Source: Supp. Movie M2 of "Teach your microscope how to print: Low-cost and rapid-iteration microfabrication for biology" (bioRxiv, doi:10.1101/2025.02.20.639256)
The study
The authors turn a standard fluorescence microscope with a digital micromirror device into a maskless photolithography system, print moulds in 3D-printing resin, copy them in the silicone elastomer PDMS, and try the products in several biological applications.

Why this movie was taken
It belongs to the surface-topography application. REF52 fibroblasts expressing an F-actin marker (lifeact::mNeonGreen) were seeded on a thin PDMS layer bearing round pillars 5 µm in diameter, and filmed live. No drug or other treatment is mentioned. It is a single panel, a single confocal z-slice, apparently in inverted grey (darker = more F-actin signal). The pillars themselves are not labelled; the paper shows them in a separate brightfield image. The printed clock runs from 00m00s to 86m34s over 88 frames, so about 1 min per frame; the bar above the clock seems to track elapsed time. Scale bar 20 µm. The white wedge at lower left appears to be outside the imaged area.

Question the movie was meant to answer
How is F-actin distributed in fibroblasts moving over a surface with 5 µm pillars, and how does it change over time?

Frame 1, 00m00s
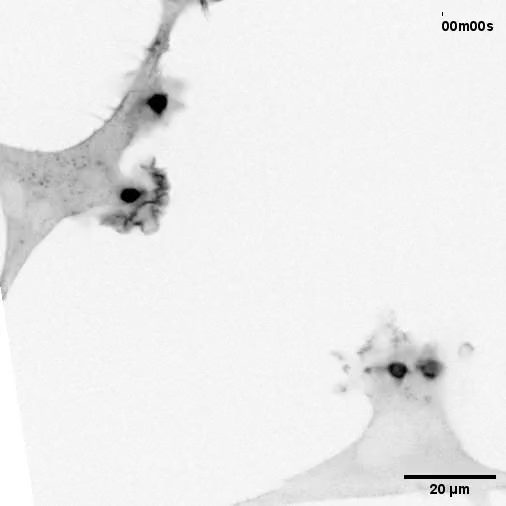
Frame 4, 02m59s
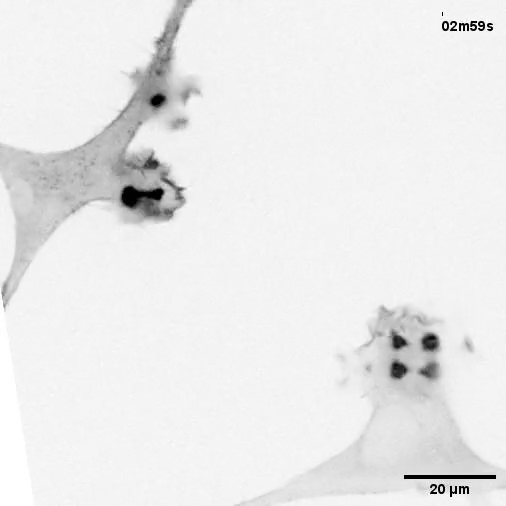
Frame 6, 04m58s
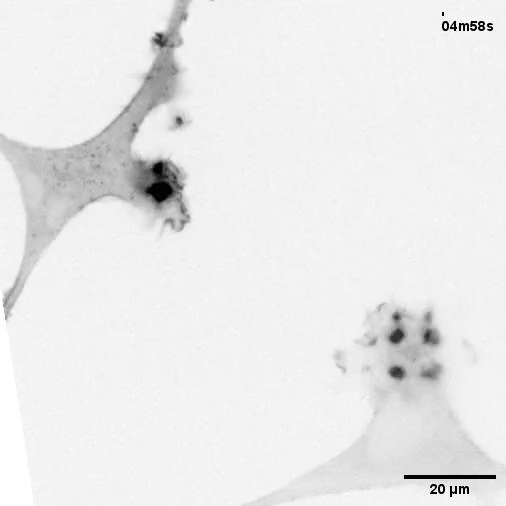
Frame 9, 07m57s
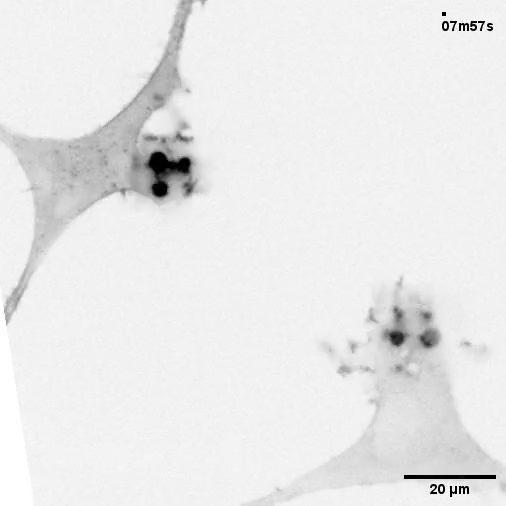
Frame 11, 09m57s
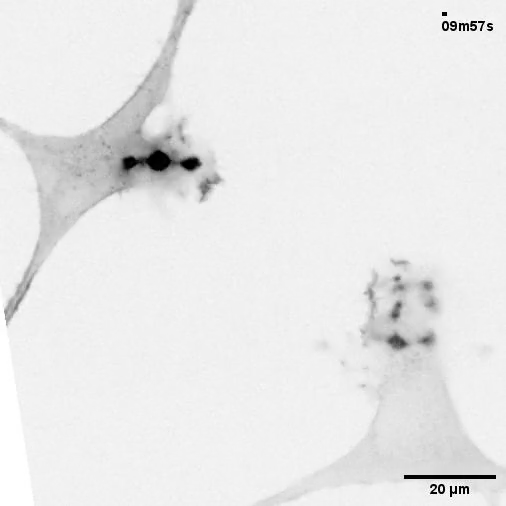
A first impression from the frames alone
Foci and bars look like casts of the open space between pillars: actin plugs in four-pillar gaps joined by actin in the channels. Seen: several foci have pointed corners directed along the lattice axes. Bars and streaks leave them along those axes rather than along diagonals, and look only about 1-2 µm wide. Rings crest at about 3 µm. Geometry: at a 6.5 µm pitch, nominal 5 µm pillars leave channels about 1.5 µm wide and four-pillar gaps about 4.2 µm across the diagonal, with cusps pointing down the channels. One hypothesis, gap filling, would therefore explain focus size, corner direction, bar width, bar orientation and ring size together. Wrapped pillars would give wider rings. Inference: the front may push actin-rich protrusions down into the gaps, like large podosome-like or invasive plugs, rather than engulf pillars. Many foci look round and pillars are unlabelled, so this is not settled.

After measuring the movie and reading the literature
Actin spots more likely on pillars than gaps
Dark actin spots at the front of two crawling fibroblasts were read as plugs filling the gaps between tiny pillars, but a rough, by-eye match to the paper's brightfield picture never puts the gap centre nearest and most often puts the spots on the pillars, as the authors say.

As two fibroblasts crawl over PDMS pillars, dense F-actin foci appear and vanish within minutes at fixed sites under their leading edges. The first reader proposed plugs in four-pillar gaps joined by actin in the channels. The decisive test, a registered brightfield and F-actin z-stack on pillars, is not in the paper or its movies. What follows is a by-eye registration of one movie and one figure panel.

Part of the description holds. Foci sit on a square lattice of about 6.5 µm pitch. Links run along the axes. Some foci are hollow: 43 of 448 detections, mostly weak, with clear lower-cell rings about 2.5-2.8 µm at the crest and 4.0-4.5 µm outside. The supporting geometry is weak. A four-fold outline dominates its neighbours in 32% and 24% of detections in the two cells, and points along the axes in 67% and 54% of those, so the left cell leans mildly towards the reader. Bars have a median width of 2.2 µm; four of five measured in named frames are about 2 µm. Axial links cannot discriminate, since pillar-to-pillar and gap-to-gap lines run the same way.

The brightfield panel shows the same field, with outlines of both cells matching the first frames. As printed, foci lie 1.3 µm from pillars and 3.7 µm from gap centres. Across 24 outline fits the nearest site is the pillar in 15, the saddle between two pillars in 9, and the four-pillar gap in none; the pillar beats the gap in 22. The two exceptions use one cell and fit poorly. Spacing does not decide: rows marginally favour pillars, columns marginally favour half-shifted sites. The evidence is therefore good against four-pillar plugs and only moderate for pillars over saddles. Pillars look 4-4.7 µm across in brightfield, close to the outer ring size, so the argument that wrapped pillars would give wider rings also weakens.

The authors state that F-actin patches form at the leading edge, 'completely engulfing the pillars', without an overlay. Osteoblasts are known to concentrate actin on top of micropillars of about 5 µm and engulf them (PMC5617863). The paper's z-stack and movie M1 concern pits and cannot test this.

I conclude that, in these two cells, foci are most likely on or around pillars (about 70%), as the paper says. The gap reading is not supported. Seen: lattice, links, rings and approximate position. Untested: engulfment, whether actin caps or rings the pillar, and what the bars are.

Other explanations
1. Gap plugs and channel casts (first reader), about 5%. For: axial links; some cornered foci, weakly axis-pointing in the left cell; bars near 2 µm in the named frames; half-shifted columns fit marginally better. Against: gap nearest in 0 of 24 registrations, and nearer than the pillar in only 2 of 24; axial links are equally expected between pillars; brightfield features look 4-4.7 µm, not clearly 5 µm, so the gap sizes assumed are uncertain.
2. Saddle between two pillars of the same column, about 13%. For: nearest site in 9 of 24 registrations. Against: 3.4 µm away in the as-printed frame, 15 of 24 fits prefer the pillar, and a square lattice gives no reason to use one saddle type only.
3. The features are pits with actin protruding into them, about 9%. For: 5 µm pit samples show similar pitch and similar foci (Figs 2B, S6B), and brightfield alone does not separate pit from pillar. Against: text, caption and movie title say pillars. It too puts foci on features.
4. Optical artefact (lensing, saturation), about 3%. Saturation rounds and enlarges some left-cell foci (16 of 278 detections) but most are unsaturated and foci come and go at fixed sites. A contribution to size is possible.

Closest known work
Nearest opened: PMC5617863 (selected passages). MG-63 osteoblasts on micropillars of about 5 µm 'concentrate their actin cytoskeleton on top of the pillars' and fully engulf them, described as attempted phagocytosis; actin on top and engulfment are described for 96 h cultures, with ROCK dependence. Same: actin on pillars and engulfment at this size. Differs: osteoblasts, cubic titanium-surfaced pillars, fixed cells. Left as new: only the minute-scale turnover at the front of moving fibroblasts, which the source paper's movie already displays.
Abstracts only: PMC8185649 (WAVE complex at saddle curvature); PMC12302533 and PMC12864879 (actin on nanoscale curvature); PMC9560619 (podosome rosettes in frustrated phagocytosis); PMC6858452 (podosome architecture). None was seen to describe plugs between pillars.

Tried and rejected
Spacing fingerprint: rows 0.81 px rms for pillars against 0.89 half-shifted; columns 1.27 against 1.20; does not discriminate. The wide lane right of the last regular pillar column as a marker: only 7 detections near x = 467-473, poorly centred. Bar direction: not discriminating, since pillar-to-pillar and gap-to-gap lines are both axial. Time-coded panel for registration: cropped about 5 px differently from the 33-min panel. First ring detector returned none because of a bad threshold; corrected in a check. My earlier draft said no registration favoured the gap over the pillar and that only fringe fits gave the largest y shifts; rechecking all 24 fits in a check showed both statements were too strong, and they are corrected here.

